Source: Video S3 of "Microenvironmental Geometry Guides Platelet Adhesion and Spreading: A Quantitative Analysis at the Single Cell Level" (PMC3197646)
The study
The authors stamp micro- to nanoscale patterns of collagen or fibrinogen onto glass, add platelets isolated from the blood of healthy adult humans, and film single platelets to ask how the shape of the adhesive surface relates to their behaviour.

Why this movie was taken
It is a time-lapse of platelets from suspension as they meet a stamped protein surface. Red is CellMask, a constitutively fluorescent membrane dye that labels platelets. Green is the fluorescently labelled stamped protein; the caption does not say whether it is collagen-FITC or fibrinogen-Alexa 488. Dark areas are glass without stamped protein, blocked with bovine serum albumin. Single panel, live fluorescence (the methods describe confocal) microscopy. Stated elapsed time is 22 min 20 s; no clock or scale bar is seen in the first and last frames, and the frame interval is not given. Many file frames are repeats. Platelets may drift through without attaching.

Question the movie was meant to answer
How do the shape, extensions and position of individual platelets change over time after they meet the stamped protein, including near its edges?

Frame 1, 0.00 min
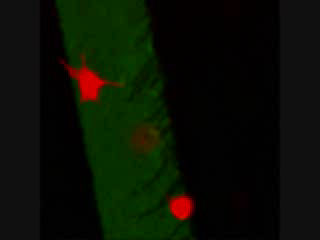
Human platelets are meeting a stripe of stamped matrix protein bordered by albumin-blocked glass, which should offer few ligands. Platelets are anucleate fragments that circulate as smooth discs. From other work, collagen engages integrin α2β1 and GPVI, while fibrinogen engages αIIbβ3; which protein is used here is not stated. Either signal normally drives calcium release and actin assembly, so the platelet rounds, sends out filopodia, then fills between them with lamellipodia. The stripe edge tests whether a platelet confines its spreading to its ligand.

The platelets are already at different stages. The one beside one edge is activated and early in spreading: CellMask outlines a compact, angular body with three slender filopodia and short corners at its base, but no broad lamella. One filopodium extends across the stripe, while another reaches to the border or slightly past it, so the platelet is probably sampling both surfaces. A second platelet, straddling the opposite edge, is still round with at most a tiny protrusion, so it has probably landed recently or is weakly activated. Between them, a dim, diffuse disc is probably a platelet above the focal plane, not yet attached. The protein coat already has dark streaks near that opposite edge, probably from stamping, so these gaps alone are not evidence of platelet remodelling.

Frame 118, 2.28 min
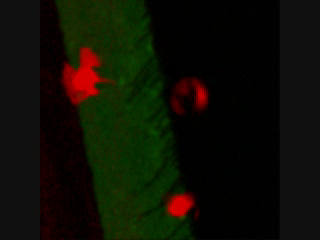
The activated platelet moves from sampling with filopodia to spreading. It first adds another filopodium near its base along the border. The filopodium pointing along the stripe then thickens into a blunt lobe, and a rounded lamella appears at the base. By now CellMask-labelled membrane fills the space between the border-side extensions. This probably reflects a switch from bundled actin to Arp2/3-driven branched networks, with new integrin contacts holding the sheet down. The lamella runs parallel to the border but not exactly on it: about a fifth of the footprint now overhangs albumin, so a thin sheet can reach past its ligand while most of the platelet is held there. The long filopodium that crossed the border is no longer distinct. It was either retracted or absorbed into the sheet. The inward filopodium stays thin, so spreading is uneven.

The round platelet at the opposite edge changes outline but does not spread, so adhesion alone has not triggered full activation.

The dim disc now looks like a drifting ring off the stripe; it may be an out-of-focus platelet or a contaminating red cell. Another platelet passed over the albumin without staying.

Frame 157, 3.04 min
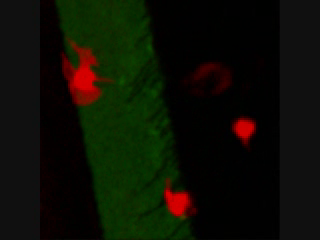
The platelet at the streaked edge is now activating after a lag, so the earlier quiet phase was a delay rather than a failure to respond. A small knob appears on its protein-facing side, persists, then lengthens into a filopodium along the stripe margin, mostly late in the interval. Actin bundles probably drive this once enough receptors are engaged. A smaller nub persists on its albumin side, and the body remains rounded without a lamella.

The more advanced platelet keeps spreading. Its basal lamella becomes a smooth, rounded fan, with dimmer CellMask signal around a bright centre, consistent with a thin sheet surrounding a thicker body where organelles probably gather. The blunt lobe extends a tapered process toward the border, while the inward filopodium barely changes. The sheet still stops near the protein edge.

Over albumin, a bright platelet with one short protrusion has come into focus, but one frame cannot show attachment. The large ring drifts and fades, so it remains unattached.

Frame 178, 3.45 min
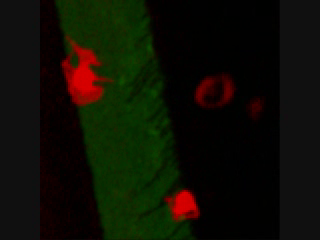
The platelet at the streaked edge withdraws the filopodium it had just extended along the margin. The filopodium shortens first and is gone by mid-interval, leaving only a stub on the protein side. Its contacts were probably too few or weak to hold it against actin disassembly or actomyosin pull. The body becomes angular and shifts slightly toward the albumin, where membrane now frames a small gap, perhaps early filling between short protrusions. Activation here is still exploratory, with no broad lamella.

The advanced platelet keeps filling in. Late in the interval, membrane bridges its border-side extension and upper lobe, turning the open notch into a hole over bare protein. Branched actin probably drives this joining of neighbouring protrusions. The outer margin still follows the stripe edge and the inward filopodium persists.

The bright platelet over albumin moves, changes apparent shape and dims, so it was not stably attached. The ring sharpens again as it drifts; its earlier fading was probably a focus change, and its broad ring shape favours a red cell.

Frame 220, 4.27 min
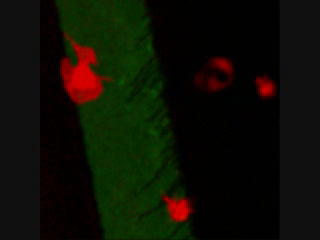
The platelet at the streaked edge pulls its footprint in from the albumin and shifts onto the protein. Its albumin-side corners withdraw, mostly in the second half of the interval, and the small framed gap disappears as the body becomes compact. That weakens the earlier idea that the gap was the start of spreading. Meanwhile its protein-side stub persists and sharpens into a short filopodium. Firmer contacts there, with weak holding on albumin, could let actomyosin tension draw the body inward, though neither force nor adhesion is visible.

The advanced platelet's membrane bridge opens early, turning the hole back into a notch, so the joining I described was temporary. Its border-side extension instead broadens into a rounded lobe continuous with the basal lamella, whose margin smooths without advancing far past the edge. The inward filopodium thins but remains.

The small platelet and the ring over albumin keep shifting and changing brightness without spreading, consistent with tumbling or moving through focus; loose tethering remains possible.

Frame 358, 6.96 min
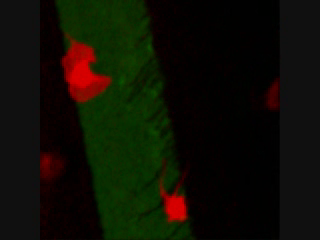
The advanced platelet now converts its filopodia into sheet. Early in the interval, its basal lamella advances along the long-lived inward filopodium until that process forms the corner of a broad wedge. Membrane also closes the border-side notch by mid-interval and this time stays, unlike the earlier bridge. The upper lobe later widens, taking up part of its tapered process. Filopodia probably provide anchored tracks between which branched actin pushes membrane. Growth goes into the protein while the outer margin stays near the border, supporting ligand-guided spreading; one inward-facing notch remains open.

The platelet at the streaked edge lengthens its protein-side filopodium, then grows a second beside it. Both persist, so this probing is more stable than before, although the second crosses onto albumin. Its body loses its albumin-side point and squares up almost wholly on protein, still without a lamella. Filopodia can evidently cross the edge while the body keeps to ligand.

The small platelet disappears early and the ring drifts largely out of view, confirming that the ring never attached firmly.

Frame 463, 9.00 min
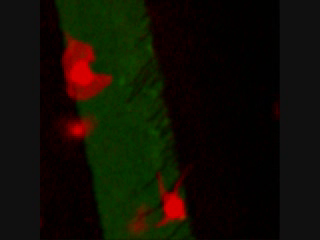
The advanced platelet is consolidating its sheet rather than gaining ground: its footprint changes by only about 5%. The upper lobe fills in along its tapered process, turning that filopodium into another lamellar corner, while the basal margin holds or draws back slightly. The bright centre, where the body is thickest, looks smaller and rounder, but its signal is at the display limit and the lamella dims in parallel. Relative to that dimming the centre keeps its area, so gathering of granules there, known in spreading platelets elsewhere, is not shown. About a seventh of the footprint still overhangs albumin. The inward notch stays open despite lying over ligand, so ligand alone does not ensure filling.

The platelet at the streaked edge grows a third, short filopodium from its base into the protein; it begins as a nub and persists. The older protein-side filopodium straightens and shortens. The albumin-crossing one extends, swings back and shortens, then lengthens again, so I overstated its stability: its tip is probably weakly held. The body rounds, still without a lamella.

Blurred platelets approach the stripe, one at its border, but changing focus and position give no evidence of firm attachment.

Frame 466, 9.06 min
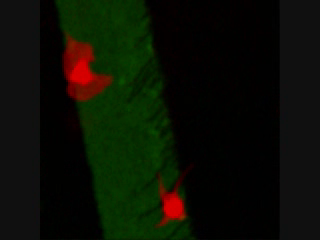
The two adherent platelets keep their places and shapes, while every blurred cell in the field disappears in a single image, about five seconds after the last one. The platelet at the border, the one over protein and the last of the ring at the far side of the albumin vanish together as the background falls. Three widely separated cells are unlikely to leave at the same instant, so a reset of focus or contrast is the better explanation. Their disappearance therefore does not show that platelets touched the ligand and failed to hold; more likely they were still above the surface, where they had not tested it.

The advanced platelet's footprint, open notch and border-side margin barely change, so its contacts are holding. Its lamella and bright centre dim and narrow together in the same image, which is again imaging rather than thinning or movement of its contents.

The platelet at the streaked edge keeps its three filopodia and rounded body, still without a broad lamella.

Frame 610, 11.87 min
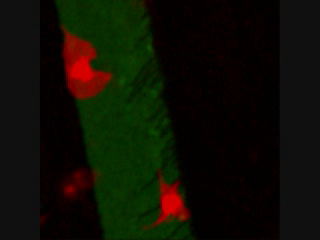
The platelet at the streaked edge shifts its reach from albumin to ligand and begins to fill between its processes. Its albumin-crossing filopodium shortens steadily, thickens, and ends as a short corner at the protein border, supporting the idea that its tip was weakly held. Meanwhile its basal filopodium lengthens into the protein and the older protein-side one holds. Late in the interval, membrane webs the base of the two upper processes and a small lobe swells at the border-side corner. This is probably the first branched-actin sheet, although earlier fillings reversed.

The advanced platelet smooths its outer margin rather than giving up ground. The bulge at its base flattens, the margin straightens parallel to the border, and its upper tip extends along that edge. A strip of about an eighth of the footprint still overhangs albumin, hardly less than before, so its fit to the ligand is close but not exact. Weak adhesion under that strip, plus cortical tension along a free edge, could straighten the margin. The inward notch stays open.

Blurred platelets pass beside both cells, and one group drifts along the border, changing focus without settling, so proximity to adherent platelets has not captured them.

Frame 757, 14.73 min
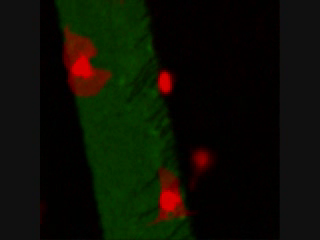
The platelet at the streaked edge now spreads on its ligand, and this time the sheet lasts. Membrane fills the space between its two upper processes by mid-interval, then broadens into a blunt lamella ending close to the protein border. That strengthens the branched-actin interpretation. At its base, membrane also webs between the inward filopodium, which shortens slightly, and the border-side corner. From that corner a thin filopodium reaches over albumin, shortens and re-extends, so probing continues beyond the edge while the sheet largely respects it.

A new platelet comes into focus just outside the streaked border and holds its place for over a minute, changing from round to angular to oval without spreading. It is probably tethered to ligand at the edge, and may be pivoting on a small contact. Other platelets drift past.

The advanced platelet keeps its shape and notch, and its overhang shrinks from about an eighth to just under a tenth of its footprint, so membrane beyond the ligand is slowly being given up. Late on, its bright centre narrows and both platelets' lamellae dim in one image as the background falls, so this is an imaging change rather than thinning or gathering of contents.

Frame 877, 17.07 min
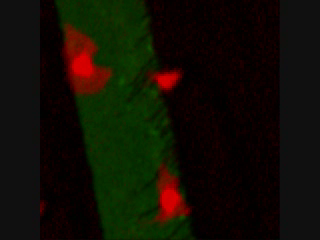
The newly arrived platelet at the streaked border now activates and finds the protein, after several minutes in which drifting neighbours failed to. It first sends a thin process over albumin, which does not last as a distinct extension, while its body swings to lie across the border with one end held there. It rounds briefly, then late in the interval pushes a pointed process onto the stripe that lengthens as the body turns triangular. This strengthens the tethering idea: a small contact at the edge probably held it until signalling drove actin protrusion. Most of its body still lies over albumin, with no lamella.

The older platelet at this edge grows a filopodium from its upper lamella, and that sheet narrows to a point, so the lasting spread I described is partly reversing. Its albumin-side filopodium shortens to a corner.

The advanced platelet keeps its footprint and notch. Its lamella brightens again, so the late dimming was probably imaging, not thinning.

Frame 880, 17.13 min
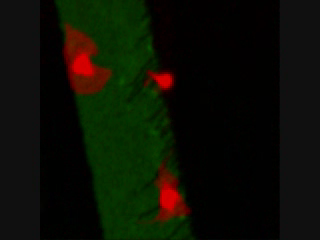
The newly landed platelet keeps its hold at the ligand edge, and its apparent change of shape is probably a change in what the image captures. In one image, about five seconds, its point over albumin disappears, its body rounds, and its process on the stripe sharpens into a filopodium with a second, shorter process beside it. The background falls in the same image and the margin of the stationary advanced platelet also sharpens, so the focus probably returned to the glass. The processes that sharpen are then those lying on the protein, while the lost point was probably part of the body raised above albumin. That arrangement fits a platelet tethered by a small contact at the border, its body free to tilt. A quick withdrawal cannot be excluded. Most of the body still lies over albumin and it has no lamella.

The older platelet's upper filopodium now reads as a long, thin process along the stripe margin, and its basal one as a fine thread into the protein. Both were faintly visible before, so they were probably hidden by background rather than newly grown.

The advanced platelet keeps its footprint, border-side margin and open notch, so its spreading has largely stabilised.

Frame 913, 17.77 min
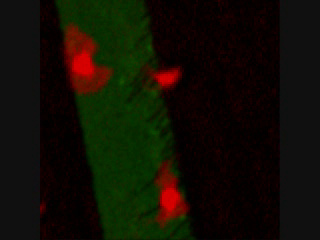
The newcomer at the streaked border stays tethered at the stripe edge, with its base fixed and most of its body over albumin. A point over albumin gradually reappears, but it enlarges in step with the rising background while the two processes on the protein blur. A slow drift of focus away from the glass would do both: it would bring a raised, tilted body into view and lose the processes lying flat on ligand. Renewed protrusion around a small contact remains possible, but the movie does not require it. The faint patch of CellMask around and between the protein-side processes is near the noise and is probably their blurred outline rather than a first sheet.

The older platelet's long upper filopodium fades over the same images, and its basal thread gives way to a shorter, blunter point turned along the stripe. The fading follows the background, so retraction of the upper thread is not established; the new basal point is distinct enough to be a real small protrusion.

The advanced platelet keeps its footprint and notch, so its contacts still hold.

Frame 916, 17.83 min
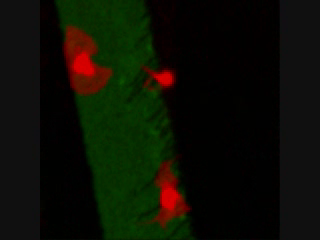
The newcomer at the streaked border is still holding ligand by filopodia, with its body hanging over albumin. In a single image, as the background drops, its albumin-side point is lost and the processes on the stripe become sharp again: one long, beside a shorter, bent or forked one. The same pairing occurred at the previous drop in background, so this is most simply focus returning to the glass, not a second withdrawal. Bare protein shows between the processes, so no sheet has filled there. Their tips probably anchor on ligand, while the raised body has not yet transferred.

The older platelet's upper thread along the margin and its basal thread into the protein are both distinct again, so they persisted while hidden. Its upper lamella still tapers, and the small point beside the basal thread remains.

The advanced platelet keeps its footprint, straight border-side margin and notch, consistent with stable contacts.

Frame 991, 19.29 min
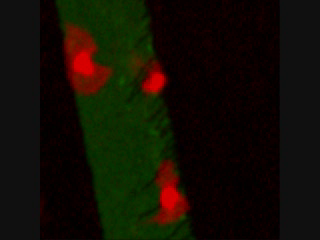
The newcomer at the streaked border now moves its body from albumin onto ligand. A point over albumin is visible at first, then withdraws before mid-interval. The background stays raised as it goes, so unlike the earlier losses this one is probably real. Its shorter protein-side process thickens while the longer one still holds, framing a small gap; the gap then closes and the bright body settles compactly where the thickened process had been. The share of the thick body over albumin falls from about five-sixths to a quarter in roughly 50 seconds. Actomyosin contraction against contacts on ligand probably drives this, with cytoplasm flowing into the anchored process, although neither is visible. Dim membrane remains beside the body. The long filopodium is lost only in the last, noisier image, beside a faint blur that may be a passing platelet.

The older platelet's upper filopodium disappears while noise is still low, leaving a rounded lamella, so this retraction is convincing. Its basal margin smooths as small points are absorbed or withdrawn.

The advanced platelet keeps its footprint and notch, so its spreading remains stable.

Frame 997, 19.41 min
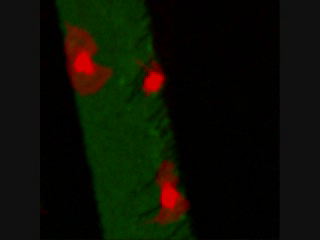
The newcomer at the streaked border keeps its body mainly on ligand, so the transfer from albumin is holding. One image on, as the background drops, no point returns over albumin and only a small nub shows at its base. The body looks smaller and rounder, but the other platelets' bright centres shrink in the same image, so rounding by cortical tension is not established. Its long filopodium onto the stripe is distinct again, so it was probably hidden rather than retracted when I lost sight of it. The blur near its tip is gone, consistent with a passing platelet. Dim membrane beside the filopodium may be a small early sheet, but there is still no broad lamella.

The older platelet's upper lamella stays blunt even in this clearer view, which strengthens the case that its filopodium there truly retracted. Its fine basal thread into the protein is still present.

The advanced platelet keeps its footprint and notch; its upper corner along the border looks sharper, probably from the lower noise.

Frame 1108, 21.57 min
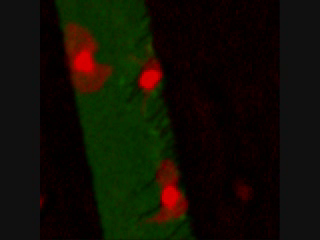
The newcomer at the streaked border completes its move and extends along its ligand. The small nub at its base grows steadily into a filopodium running down the stripe, mostly in the first two-thirds of the interval, then holds while its signal fades. Early on, a corner of the body pushes briefly toward albumin and is withdrawn within about half a minute. Soon after, less than a twentieth of the thick body lies beyond the border. The dim membrane opposite the basal filopodium becomes a small, rounded wedge, probably an early lamella. Filopodia on that side also persist, but become faint late as noise rises, so their retraction is uncertain. Actin bundles reaching in opposite directions could anchor the body against sliding back onto albumin.

The older platelet's basal thread broadens into a pointed wedge, probably as sheet fills along the filopodium.

The advanced platelet keeps its footprint and notch, though its pointed upper corner becomes rounded, and almost no membrane now overhangs albumin along its outer margin. Blurred platelets over albumin and near the border still drift past without settling.

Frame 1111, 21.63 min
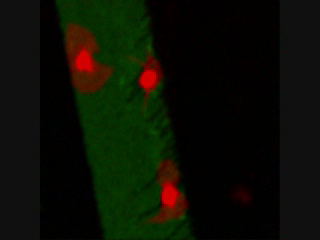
The newcomer at the streaked border is still anchored on its ligand in several directions, and its body has not slipped back toward albumin. As the noise drops, its filopodia opposite the basal one are distinct again: a thin process reaches into the stripe and a shorter one points along the border. They were therefore probably hidden rather than retracted. The basal filopodium persists, and the small lamellar wedge stays within the protein border. Opposing contacts probably balance cortical tension, which keeps the thick body round.

The older platelet keeps its blunt upper lamella and basal wedge, and a faint thread still seems to extend from the wedge tip. Its bright centre and that of the advanced platelet look narrower, but every lamella dims in the same image, so this says nothing about movement of their contents.

The advanced platelet's footprint and notch hold. The blurred platelet over albumin shifts and dims in that same step, so its dimming is no guide to whether it is attached.

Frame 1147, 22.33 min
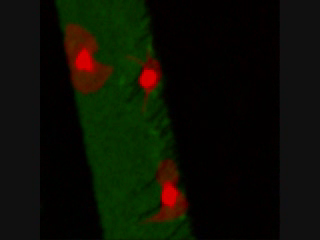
The three adherent platelets hold their ground on ligand while the blurred platelet over albumin fades and drifts away early in the interval, so it was never firmly attached. Another appears briefly at the limit of view and is also lost. Albumin evidently captures neither, although platelets above the surface would not have tested it.

The newcomer keeps its basal filopodium, its opposing processes and its small lamellar wedge, and its body does not slide back, so the transfer onto protein is stable over this interval. The older platelet keeps both lamellae; its basal wedge now tapers continuously to its tip, probably because a little more sheet has filled in along the thread. The advanced platelet's footprint, border-hugging margin and notch persist.

The platelets therefore finish at different degrees of spreading, but all have their bodies and sheets largely within the stripe. This fits integrin contacts on ligand stabilising protrusions and weak holding on albumin limiting them, though the movie shows neither contacts nor forces directly.

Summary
Platelets that contact ligand normally signal through adhesion receptors to actin: filopodia probe, then lamellae fill between them and contacts hold the sheet. Here, three platelets followed parts of this sequence at different times. The advanced platelet had filopodia at 0 min and its first lamella by 2.28 min. A membrane bridge formed and reopened (3.45–4.27 min), then filopodia became the corners of a lasting sheet by 6.96 min. Its shape changed little after 11.87 min, but its overhang on albumin slowly disappeared.

A second platelet, round across the opposite edge at 0 min, sent out filopodia by 3.04 min and shifted onto protein by 4.27 min. It formed sheet by 14.73 min and later remodelled it. A newcomer, held just outside that border from about 13 min, sent a process onto the stripe by 17.07 min. Most of its body crossed between about 18.3 and 19.1 min, and it ended with filopodia and a small lamellar wedge. Weak holding on albumin and actomyosin tension probably drove these shifts. Drifting platelets did not settle, though many were probably above the surface.

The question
After meeting the protein, the platelets changed from compact bodies to filopodial and then, to different degrees, lamellar shapes. Near edges, filopodia could cross onto albumin (6.96 and 14.73 min), but these extensions did not last. Sheet could overhang too: about a fifth of the advanced footprint at 2.28 min, an eighth at 11.87 min and about 1% at the end. Two edge platelets moved their bodies onto protein (0 to 6.96 min; 18.3 to about 20 min).

The movie answers clearly for the final shape and position of these platelets, but only partly for general edge behaviour. It follows three platelets on one stripe, with images about 5 s apart. Background and focus change in abrupt steps (9.06, 17.13, 17.83, 19.41 and 21.63 min), which hide and reveal thin filopodia, raised parts of platelets and floating cells. It shows neither adhesion nor force, and the protein is unnamed.

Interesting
1. The advanced platelet kept an inward notch over apparently intact ligand from 6.96 to 22.33 min; a platelet in a companion movie (Video S4) also kept one wholly on protein, so the border is not required. Limited membrane or a contractile actin arc could prevent filling. I am confident it persists, not why. Image F-actin and myosin, and inhibit myosin; blebbistatin cut platelet traction without reducing spread area on fibrinogen [PMC10877441], so it could separate tension from spreading.

2. Both edge platelets moved their bodies onto protein before forming broad sheet, as did one in Video S2, so recentring may precede spreading. Confidence in the order is moderate, from three platelets. Platelets elsewhere use Arp2/3-dependent lamellipodia to migrate along adhesive gradients [PMC7666582], so myosin pull is not the only candidate. Track many edge landings, with traction imaging and integrin-, Arp2/3- or myosin-blocking treatments.

3. From 9.06 min, the advanced platelet's whole footprint slid along the stripe by about an eighth of the stripe's width, and the second platelet's centre moved similarly, though its basal tip stayed nearly in place. The protein image neither shifted nor blurred when platelets lost focus, so it may be a still image beneath the movie. Specimen drift, flow or gliding could explain the slide. Drift alone is unlikely to explain the lost overhang, because the second platelet did not move outward across its border. Confidence is high for the shift and low for its cause. Film protein and platelets together with fixed beads, and stop any flow.

